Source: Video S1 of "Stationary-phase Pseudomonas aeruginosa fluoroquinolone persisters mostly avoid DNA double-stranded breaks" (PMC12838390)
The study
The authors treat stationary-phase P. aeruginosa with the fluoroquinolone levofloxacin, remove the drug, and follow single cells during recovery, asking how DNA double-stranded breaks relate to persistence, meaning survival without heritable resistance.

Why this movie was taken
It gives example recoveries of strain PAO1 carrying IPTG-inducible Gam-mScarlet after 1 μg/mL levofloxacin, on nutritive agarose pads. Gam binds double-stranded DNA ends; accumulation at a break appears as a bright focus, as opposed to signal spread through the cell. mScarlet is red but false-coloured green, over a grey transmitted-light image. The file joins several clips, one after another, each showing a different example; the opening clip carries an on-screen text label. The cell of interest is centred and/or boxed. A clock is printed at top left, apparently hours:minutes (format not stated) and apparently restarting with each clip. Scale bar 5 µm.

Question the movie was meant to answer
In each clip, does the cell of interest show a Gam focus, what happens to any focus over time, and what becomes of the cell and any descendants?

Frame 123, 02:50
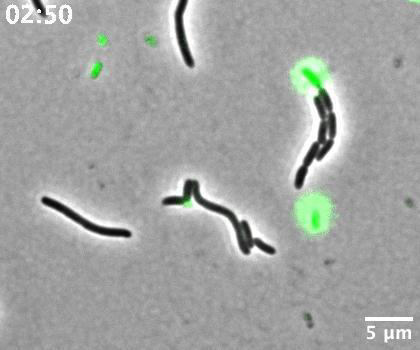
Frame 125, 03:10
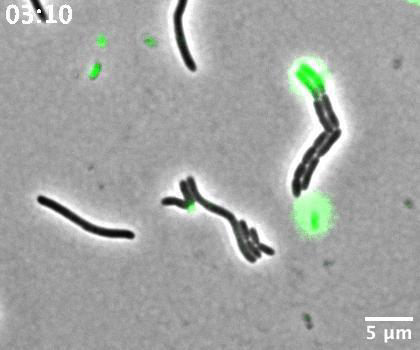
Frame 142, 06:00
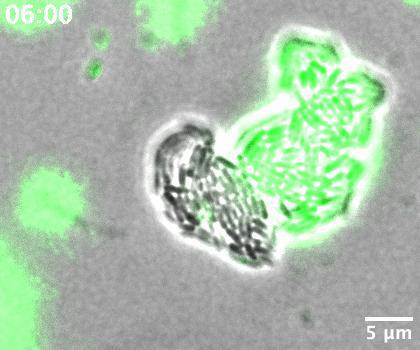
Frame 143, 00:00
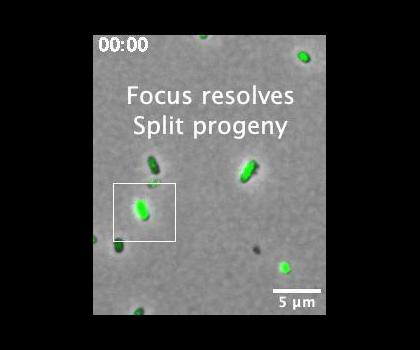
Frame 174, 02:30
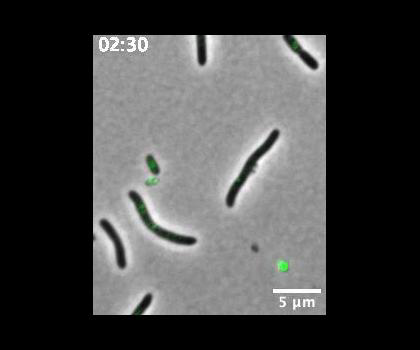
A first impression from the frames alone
Filaments seem to burst at one end, leaving a non-fluorescent ghost tail along the rest of the cell. Seen: before lysis one filament is about 10 µm long. Afterwards its roughly round cloud is centred on one former end, and a thin, faint phase remnant runs out to where the other end lay, persisting to the end of the clip. A second filament leaves a similar tail from its cloud. The tails are not bright. Inference: contents left through one local rupture near a pole, emptying the distal part, rather than the wall failing along its length. A local endolysin hole, a weak pole or an early septal site could do this. A burst filament at the edge of clip 4 instead stays bright along its whole body inside its cloud (frame 196), so rupture or DNA retention varies between cells.

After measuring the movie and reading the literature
Some bursting bacteria leave rod-shaped empty shells
In these films a few antibiotic-damaged Pseudomonas cells burst with their glowing contents landing near one end or to one side, while a faint rod-shaped remnant stayed where the cell had been; where and how the wall broke was not seen.

The decisive test, watching the wall break, cannot be run: frames are ten minutes apart. Nor can pole age, septa or an endolysin be tested. What remains is the shape of the aftermath.

The main filament is as the first reader saw it, with changes. At frame 126 it is about 11 µm long and dark. At 127 a cloud about 6.8 µm wide sits with its centre 12-17% along the old cell. A thin residue lies in the old outline, darker than every one of 362 copies of that outline placed on blank pad, where nothing lay before the cell grew there. It fades but lasts to the end of the clip. In the red channel it also runs beneath the cloud. The whole cell emptied; the tail is the uncovered part of a full-length ghost. The second tailed filament is cut by the field edge. The bright clip 4 filament was unlit until 193 and lit up while still dense, so it is not a case of contents staying put after emptying.

Across both movies 8 of 8 measured emptying cells leave a residue darker than all blank copies. Only three are clean: whole in view and free of neighbours. In two of these the cloud is clearly displaced, towards one end in the PAO1 filament and sideways in the PA14 cell of frame 216. In the third, PA14 frame 98, the shift is weak and depends on threshold. Only one of three is near an end. A cropped clip 1 cell has a centred cloud, which counts against local release; a cropped PA14 cell at frame 300 has a sideways one, which counts for it.

So a rod-shaped residue is seen; a local breach is a fair inference for two cells; a preferred pole is not supported. An escaping bulge, or wall failure with contents pooling on one side, would look similar.

The source paper scores explosive and shrinking lysis and shows a cloud with a dark residue in Fig 1D, without discussing geometry. Figs 2, S1 and S2 do not address it. The form is known: lambda and T4 lyse E. coli locally and leave ghosts. P. aeruginosa explosive lysis is known too, induced by ciprofloxacin and needing Lys, though described as rounding and annihilation. Only the setting is new, and on very few cells.

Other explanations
1. Bulge or spheroplast leaves at one place and bursts, old envelope stays: about 17%. The same lab reports spheroplasts before explosive lysis; no bulge is visible one frame earlier; not separable at 10 min.
2. Wall fails along its length and contents pool on one side: about 18%. Cannot be excluded; frame 98 and the cropped clip 1 cell fit it as well as a local breach does.
3. Whole cell rounds up and is annihilated, as in biofilms: about 4% for these cells. Against: the residue keeps the rod outline.
4. Debris, another cell, or overlay artefact: about 1%. Against: blank earlier frames, exact register, residue in both files. Display clipping does exaggerate cloud size.
5. Clip 4 difference as DNA retention: cannot tell. The body stays phase-dense, so it may be another death mode.

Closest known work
Nearest in form: PMC10865782 (opened, passages), lambda in E. coli: explosive, usually polar lysis through a single hole, leaving a less refractile rod-shaped ghost. Same morphology; differs in organism, phage cause and fast imaging.
PMC8289217 (opened, passages): T4 lysis polar 64/103, mid-cell 18/103, after rounding 21/103; grey ghosts. Same mixed sites; differs in organism and cause.
PMC4834629 (opened, passages): nearest in organism. P. aeruginosa explosive lysis, induced by ciprofloxacin, Lys-dependent; 150 of 150 eDNA release events went through round cells and annihilation. Rod ghosts not in the passages read.
PMC10896071 (opened, passages): same lab, levofloxacin; spheroplasts and explosive lysis, absent in recA mutants; no breach site in the passages read.
PMC7815802 (opened, passages): P. protegens tailocins gather at poles, cells round up and lyse.
PMC13393414 (opened, passages): norfloxacin, maltocin endolysin at poles of Stenotrophomonas, lysis site inferred.
PMC8131026, PMC8609362 (opened, passages): holins and pyocin lysis in P. aeruginosa; no ghost geometry found.
Left as new: only the setting, rod-shaped residues with displaced contents in P. aeruginosa recovering from levofloxacin (2 of 3 clean cells).

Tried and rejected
Against my reading: frame 98 off-axis shift falls from 4.4 to 1.4 px as the threshold rises; clip 1 cell cloud is centred (cropped); the clip 3 focus cell has a live neighbour over its outline at frame 120, and its shift falls from 6.6 to 1.4 px, so its residue value and geometry (0.31-0.34) are not clean; S2 frame 90 (0.41-0.45) touches an already dead cell; S2 frame 300 is cropped. My first submission counted these as measurable; they are now set aside.
Small clip 3 cell: cloud at 0.16-0.20 of a short body that stays phase-dense (77 -> 91); not an emptying cell. S2 frame 287: touching cells merged in segmentation, unusable. S2 frames 288/304 and clip 4 frame 194: automated matching failed.
Rejected: fixed polar site; emptying of only the distal part; debris.
Unexplained: displayed signal rises from 0 to over 270,000 with a cloud 4.5 times the filament's area, more than simple redistribution under a fixed display would give; cause not pursued.
Not testable: pole age, septum, Gam focus relation, Lys, second-scale dynamics.

